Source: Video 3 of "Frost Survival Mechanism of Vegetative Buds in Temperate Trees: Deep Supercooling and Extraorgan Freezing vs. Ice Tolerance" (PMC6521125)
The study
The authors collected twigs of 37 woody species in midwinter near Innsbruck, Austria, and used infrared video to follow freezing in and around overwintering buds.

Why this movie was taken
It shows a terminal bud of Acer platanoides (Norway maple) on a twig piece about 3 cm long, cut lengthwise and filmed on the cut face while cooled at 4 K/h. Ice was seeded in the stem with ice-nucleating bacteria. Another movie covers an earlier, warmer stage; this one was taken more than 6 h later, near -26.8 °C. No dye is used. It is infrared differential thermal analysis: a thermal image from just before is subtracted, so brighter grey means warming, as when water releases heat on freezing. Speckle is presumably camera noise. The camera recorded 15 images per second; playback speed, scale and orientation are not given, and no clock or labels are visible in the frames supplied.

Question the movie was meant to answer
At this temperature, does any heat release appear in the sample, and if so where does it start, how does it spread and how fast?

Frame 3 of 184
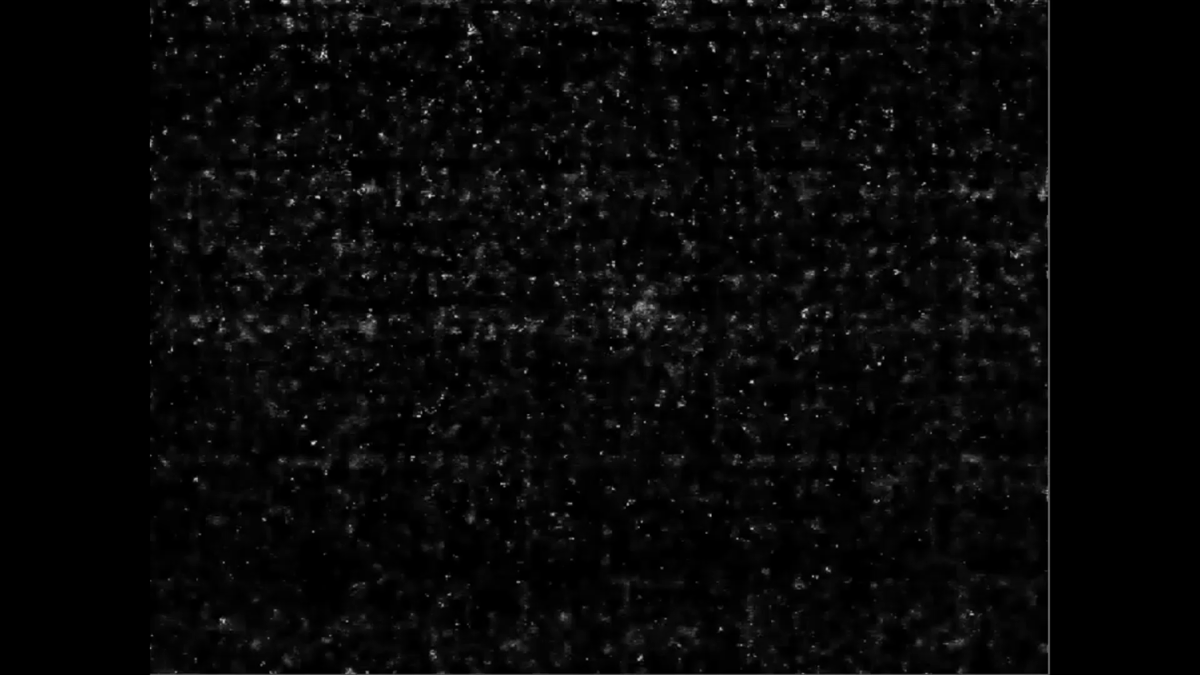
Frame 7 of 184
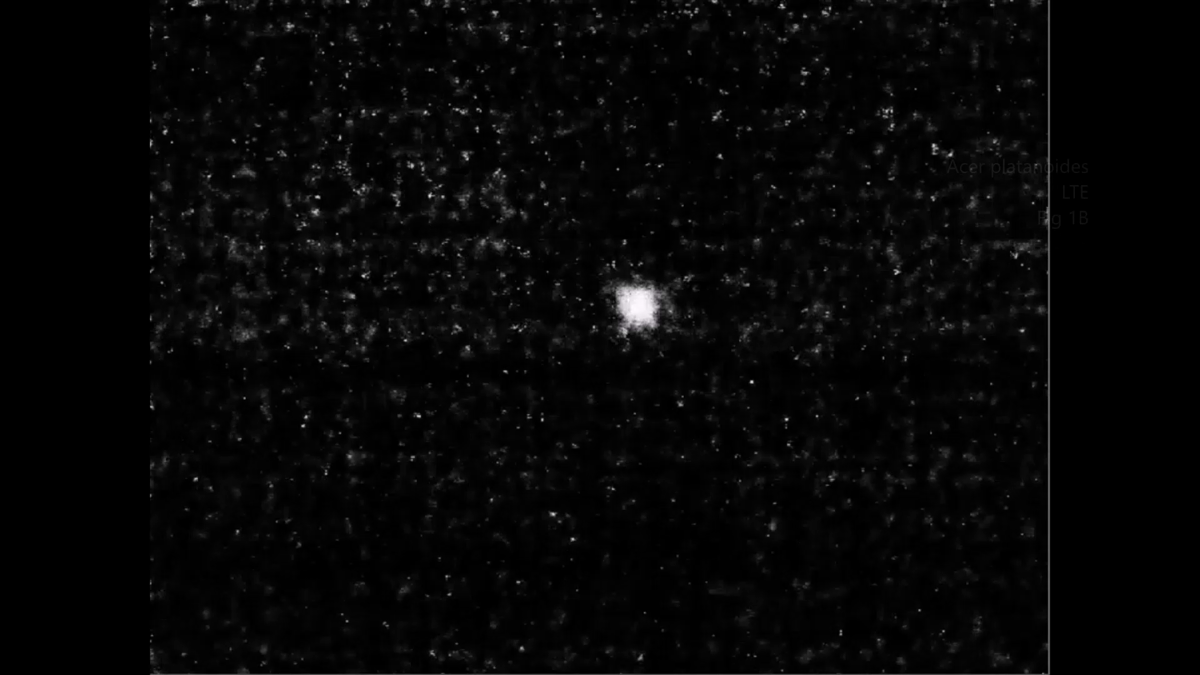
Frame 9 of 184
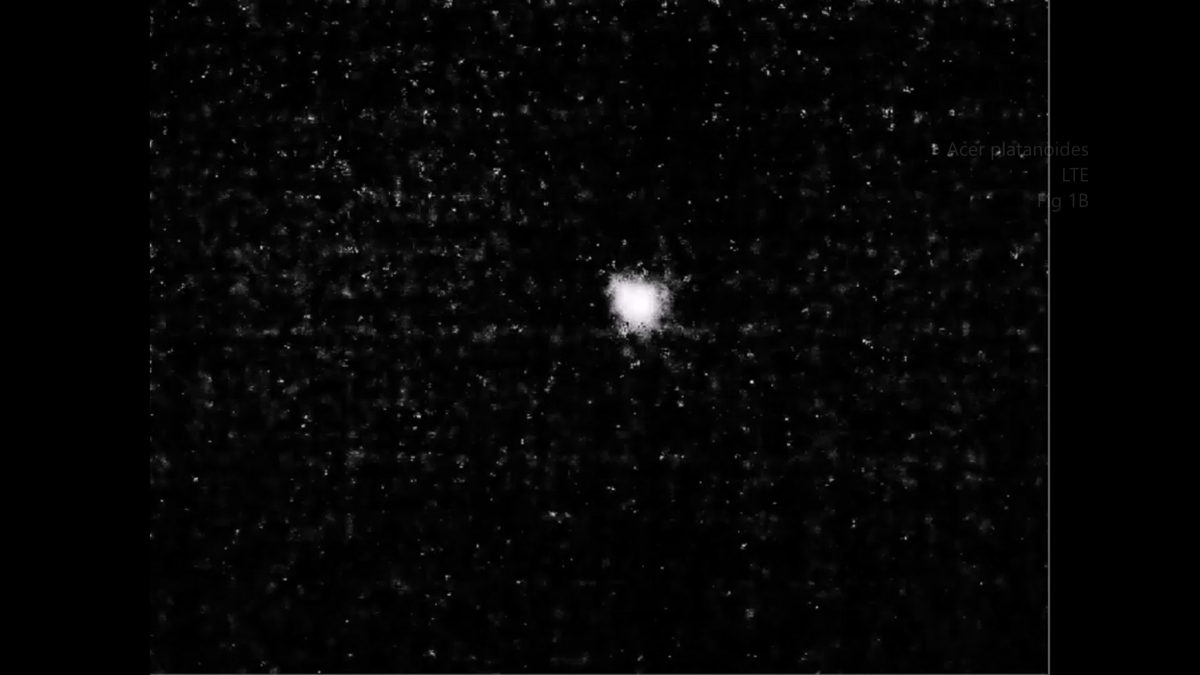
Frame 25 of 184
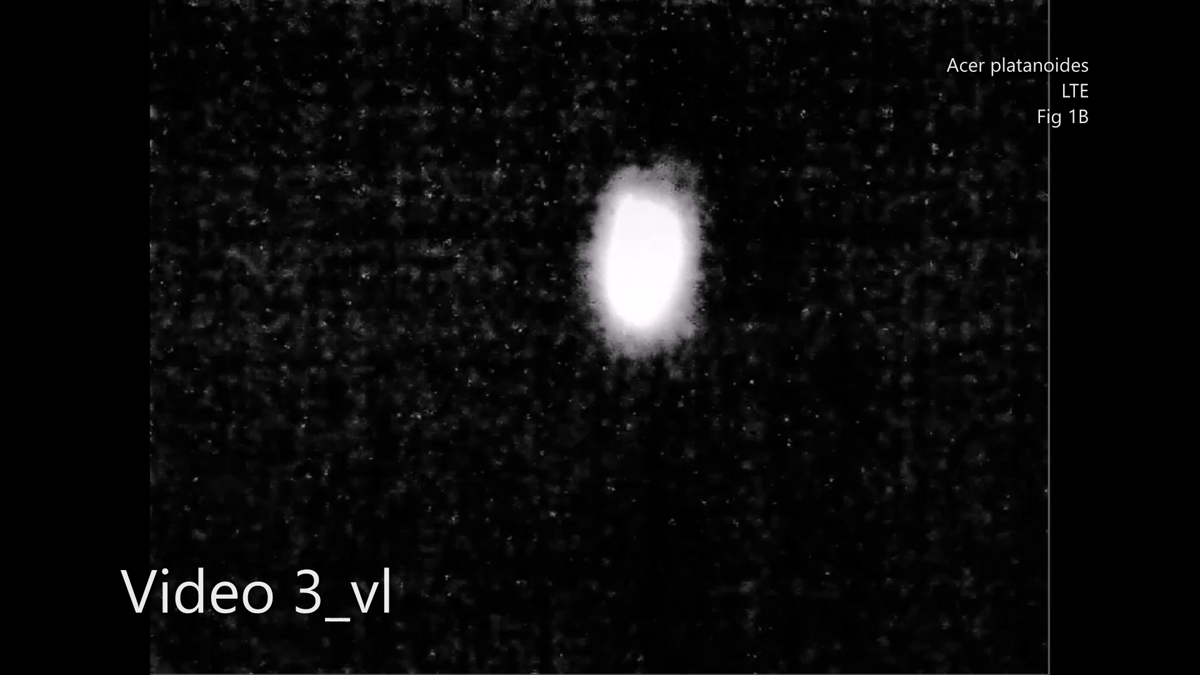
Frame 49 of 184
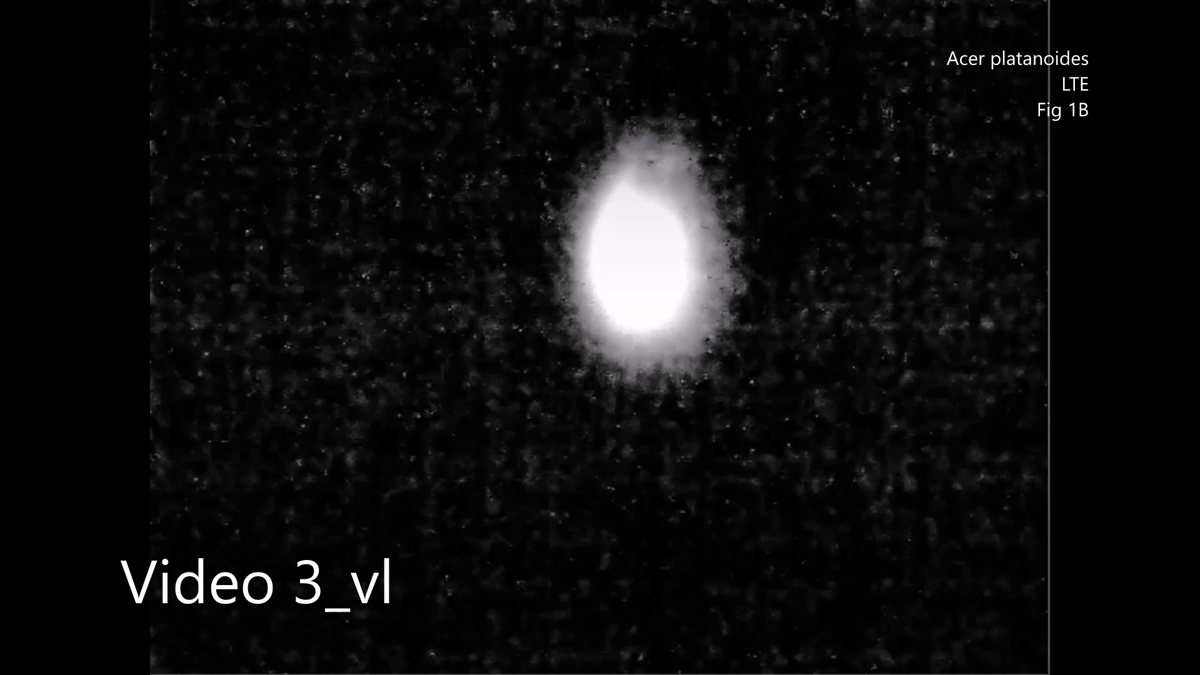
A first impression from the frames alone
Freezing jumps tipward and wraps round a pocket that freezes last. Seen: the first spot stays small through frame 9. By frame 13 a second, sharper site lies tipward of it, joined by a narrow neck. By 18 the two form a curved body around a cool notch. By 23 the notch has shrunk to a small dark pocket inside the warm mass, and it is gone by 25. Conduction alone cannot make a remote site with sharper edges than its source. Inference: ice followed a preferred path, such as a procambial strand or one primordium margin, and reached the enclosed tissue later. The pocket could be an air gap between folded leaves, drier tissue or the meristem dome. If it is the meristem, it froze last in this unit.

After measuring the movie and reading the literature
Freezing in a maple bud advances by jumps
In one deeply cooled maple bud, heat from freezing appeared at a basal spot, then suddenly nearer the tip, then on the facing side; a small enclosed spot warmed last, but heat soaking in from its hot surroundings is enough to explain that spot.

What cannot be tested comes first. No section is registered to the thermal images, so no part of this bud can be named, and ice beneath the cut face is invisible. Everything below is one bud.

The jump is real. Each image is stored twice, so I used odd frames. A basal spot brightens steadily through frames 3-9; in the next image a site 71 px tipward goes from 34 to 254 grey levels, joined by a dimmer neck, with a sharper edge than the base. Between frames 17 and 19 the facing side, which the first reader missed, goes from 29 to 180. A diffusion model driven by the measured surroundings predicts at most 15 and 81 at these sites, against 254 and 179 measured. So in 2 of 2 sites tested in the first unit, heat was released locally. Ice arrived by a favoured route, possibly below the surface, or nucleated anew; the neck favours a route.

The pocket is real too, 45 grey levels deep at frame 21 against at most 1.2 in later control cores. Figure 1B shows it at +1 s and not at +3 s. But the claim that it froze last failed its test. Its measured rise (63, 154, 191, 228, 249) lies within what conduction from its rim predicts, with no excess heat in any of five steps. A gap or fold would look the same. Clipping could hide slow freezing, so this does not prove that it held no ice.

A second unit wraps round a notch in the same way in frames 95-105, but that notch is shallow (9 grey levels) and also within conduction range; one site there exceeds it modestly (245 against 205). Two notches argue against the meristem, since a shoot has one apex. Paired folded leaves, as in Supplementary Figure 2B, would suit two units; this is inference.

The other three movies show different events and cannot replicate it. The paper prints these shapes but describes only one starting spot and rapid spread. The nearest known result is freezing of bamboo leaf tissue in discrete units; grapevine authors warn that heat spread can mimic ice spread, as it may here. What is left as new is an ordered sequence of jumps inside one vegetative bud, not found in the open papers searched. Raw temperatures at the full camera rate over that bud's own section would decide it.

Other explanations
1. Pocket is only a gap, fold or other tissue warmed by conduction. For: all five measured steps fall within conduction predictions, and none needs extra heat. Against: slow freezing hidden by clipping is not excluded, and grey is only assumed proportional to temperature. About 75-80%, for the pocket only.
2. One continuous front below the cut face that surfaces at the tipward site. For: base spot weak and diffuse at first, neck dim. Against: nothing excludes it. About 35%; compatible with the leaf reading.
3. Second independent nucleation at the tipward site. For: brighter beyond the neck. Against: joining neck, and timing within four or so images of the first. About 10%.
4. Meristem freezing last. Against: no excess heat in the pocket; a similar notch in a second unit, and one shoot has one apex. For: the apex could not be located. About 5%.
5. Conduction alone for the tipward jump. Against: predicted at most 15, measured 254. Under 2%.
6. Display or compression artefact. Against: persists over many images and appears in Figure 1B. Under 3%.

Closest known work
Nearest besides the source: PMC4292310 (opened passages; bamboo leaf blades): supercooled leaf tissue freezes in discrete units bounded by veins, upper and lower mesophyll separately. Same principle; what is left is an ordered sequence of jumps inside one vegetative bud.
PMC6521125 (source, opened passages): same event plotted, sequence not described.
PMC5725666 (opened passages; spruce buds, infrared): same intrinsic nucleation inside a supercooled primordium; stepwise path not described in passages read.
PMC6802181 (opened passages; grapevine, X-ray): freezing from bud centre outward over minutes, secondary bud separately; warns that heat spread mimics ice spread in infrared, which a check bears out for the pocket.
PMC6914373 (opened passages; potato leaf): diffuse second freezing without a start point, a contrast.
PMC6618773 (opened passages; Alnus buds): stem ice stops below bud; no such path in passages read.
PMC8137482 (search abstract only; wheat): leaves freeze independently in sequence.

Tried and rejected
Frame drop between 9 and 11: base brightening is smooth, none found. Conduction for tipward and facing sites: rejected by mirror path and diffusion test. Pocket as last to freeze: diffusion test gives no excess heat, so dropped as a claim. The first run of that test returned no output and was repeated at one-third resolution. Registration to Video 2 and the photograph: too uncertain, abandoned. Second-unit notch also within conduction range. Speed in mm/s not claimed: scale and frame interval uncertain.

